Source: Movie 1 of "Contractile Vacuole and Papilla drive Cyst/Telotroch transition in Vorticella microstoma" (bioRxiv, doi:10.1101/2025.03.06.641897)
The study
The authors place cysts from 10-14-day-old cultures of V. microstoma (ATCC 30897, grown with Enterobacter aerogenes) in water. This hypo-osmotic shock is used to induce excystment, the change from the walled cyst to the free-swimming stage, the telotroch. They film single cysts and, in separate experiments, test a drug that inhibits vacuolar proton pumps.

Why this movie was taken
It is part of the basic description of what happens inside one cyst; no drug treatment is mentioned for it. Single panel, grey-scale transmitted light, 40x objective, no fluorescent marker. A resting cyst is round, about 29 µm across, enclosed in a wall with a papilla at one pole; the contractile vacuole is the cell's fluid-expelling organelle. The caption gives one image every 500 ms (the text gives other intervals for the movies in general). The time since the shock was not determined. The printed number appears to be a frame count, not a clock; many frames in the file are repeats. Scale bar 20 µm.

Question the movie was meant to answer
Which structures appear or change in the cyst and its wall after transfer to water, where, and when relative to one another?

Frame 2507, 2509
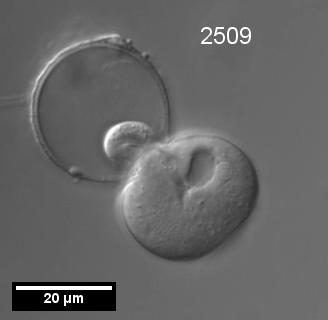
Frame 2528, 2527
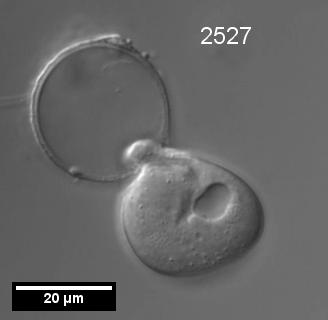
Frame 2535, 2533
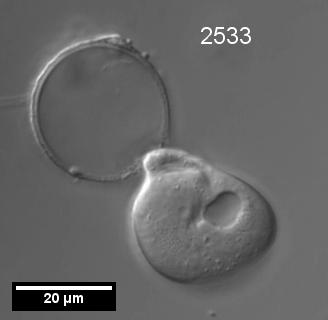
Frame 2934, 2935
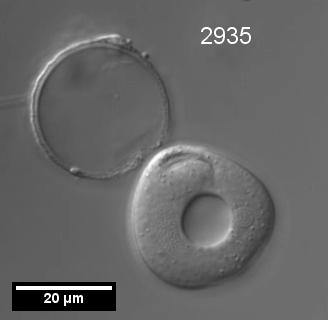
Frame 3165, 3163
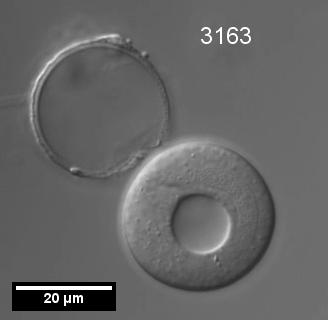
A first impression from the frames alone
The contractile vacuole becomes a giant non-pulsating store after exit while filling continues. Seen: the vacuole grows from about 8.5 to 12.5 µm, roughly ten times its usual full volume, with no emptying for more than six minutes at the stated interval. The early gain, about 2 µm³ per second, is close to the previous expulsion rate. Inference: discharge fails, not collection. Established: in Colpoda a non-pulsating vacuole forms before wall rupture (PMC4070682). Here the enlargement follows release, so it cannot have opened this wall. It could be a programmed pause before swimming, a strained pore, or osmotic failure in an abnormal excystment.

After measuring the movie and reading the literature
Freed Vorticella cell fills but never empties vacuole
After squeezing out of its cyst, the one Vorticella cell filmed long enough stopped emptying its water-expelling vacuole, which filled to about eight times its last full volume while the cell grew and rounded; whether this is a normal pause or a failure was not tested.

In the one cell followed for more than 65 s after leaving its cyst, the contractile vacuole filled and was not seen to empty. The tests needed to say why were not made: nobody filmed this cell until it swam or burst, stained it for viability, or varied the osmolarity.

Inside the cyst the vacuole emptied 11 times between frames 1657 and 2395, every 54-108 counts, at about 5-6 µm when full. The wall opened at 2443-2449 and the vacuole, visible but distorted, passed through the gap. In the 774 counts after the last systole there were none, although seven to nine were due. The vacuole grew from 6.9 µm at 2545 to 12.0 µm at 3157, about eight times its last full volume. At an inferred 0.5 s per count it filled at 1.6-2.4 µm³/s, against 2.1-2.6 before. So collection continued and discharge stopped. The first reader's numbers need small corrections: the starting diameter is smaller, and six minutes counts from the last systole.

The cell changed too. Its outline grew from 624 to 782 µm² and became nearly circular, and the mouth cavity faded. This suggests, but does not show, a cell losing control of its water. Against that, freed telotrochs in this study are normally much larger (1,595 µm²), no lysis is seen, and granules still move. I give blocked discharge in an abnormal cell about 50% and a normal pause about 40%.

Neither other movie repeats it (0 of 2). Movie 3 ends after about 36 s with a slightly larger vacuole. Movie 2, about 65 s, probably shows a discharge at or after exit, which speaks against a general pause.

The enlargement itself is already plotted: telotroch vacuoles are 1.6 times wider than at the last pulse in 14 cells, and Fig 2F shows this cell. I opened all figures and supplementary figures. The beat plots stop at release, Fig 5C does not follow the vacuole beyond it, and Fig 8 draws a large vacuole without saying whether it beats. The published version adds no report of lost beating in the parts read.

The nearest known result is Colpoda, where a non-pulsating vacuole grows before exit and breaks the wall, and where azide-treated cells stop pulsating, swell and burst. What remains new is one unpoisoned Vorticella in which emptying stopped around release and not before it. It is of modest interest, chiefly as a caution that published telotroch vacuole sizes may be taken from vacuoles still filling.

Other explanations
1. Normal temporary pause of a newly freed telotroch (about 40%). For: by eye about 10 of 14 plotted telotroch vacuoles exceed 12 µm (Fig 3E); large vacuoles in several cells of Suppl Fig 1; the authors' scheme draws a large vacuole in the freed cell (Fig 8). Against: Movie 2's probable discharge; fading mouth; resumption never filmed. These cells were chosen as not yet swimming, so stalled cells may be over-represented.
2. Kinked or damaged cytopharynx or pore: one form of the main reading. For: the vacuole and cytopharynx distort in the opening. Against: no pore is visible; a strand lies near the vacuole until about 3043.
3. Colpoda-type vacuole that opens the wall: excluded here; the wall opened at 2443-2449 with an ordinary-sized vacuole.
4. Focus, flattening or scale artefact (under 5% for the whole growth): spacers 0.5-1 mm, steady growth over 100 frames; but a step at 2941-2983 coincides with rounding or rotation.
5. Light damage or long exposure to water (about 5-10%, overlaps the main reading): untestable, no control.

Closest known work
Nearest: PMC4070682 (opened in passages), Colpoda cucullus. Same: a contractile vacuole stops pulsating and keeps growing. Differs: the excystment vacuole forms before and ruptures the wall; in azide-treated vegetative cells pulsation stops, the vacuole expands and cells burst, but a poison was used.
PMC13731103 (opened in passages and characters 22,400-34,400): published version of this study. Same 1.6-fold increase; suggests the vacuole aids osmotic balance; concanamycin A reduces beating in cysts. No lost discharge after exit in the parts read.
PMC8891572 (passages): review; excystation vacuole before exit.
PMC7262877 (abstract only): Dictyostelium copine mutant, large vacuoles slow to expel.
Left as new: in 1 cell, discharge absent for 7-9 cycles after, not before, release, while filling continues.

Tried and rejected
Automatic systole detection gave false peaks; only the strong late peaks, which match the kymograph, are used. First cell outline was clipped and replaced. The circle fit at 2443 (3.9 µm) is a bad fit. One script failed. Movie 2 vacuoles were not measured: low contrast, focus shifts. Post-exit frame differences were not used: focus and rotation dominate. My first estimate of 65% for osmotic failure was lowered to 50% because the paper's telotrochs are normally larger than this cell.

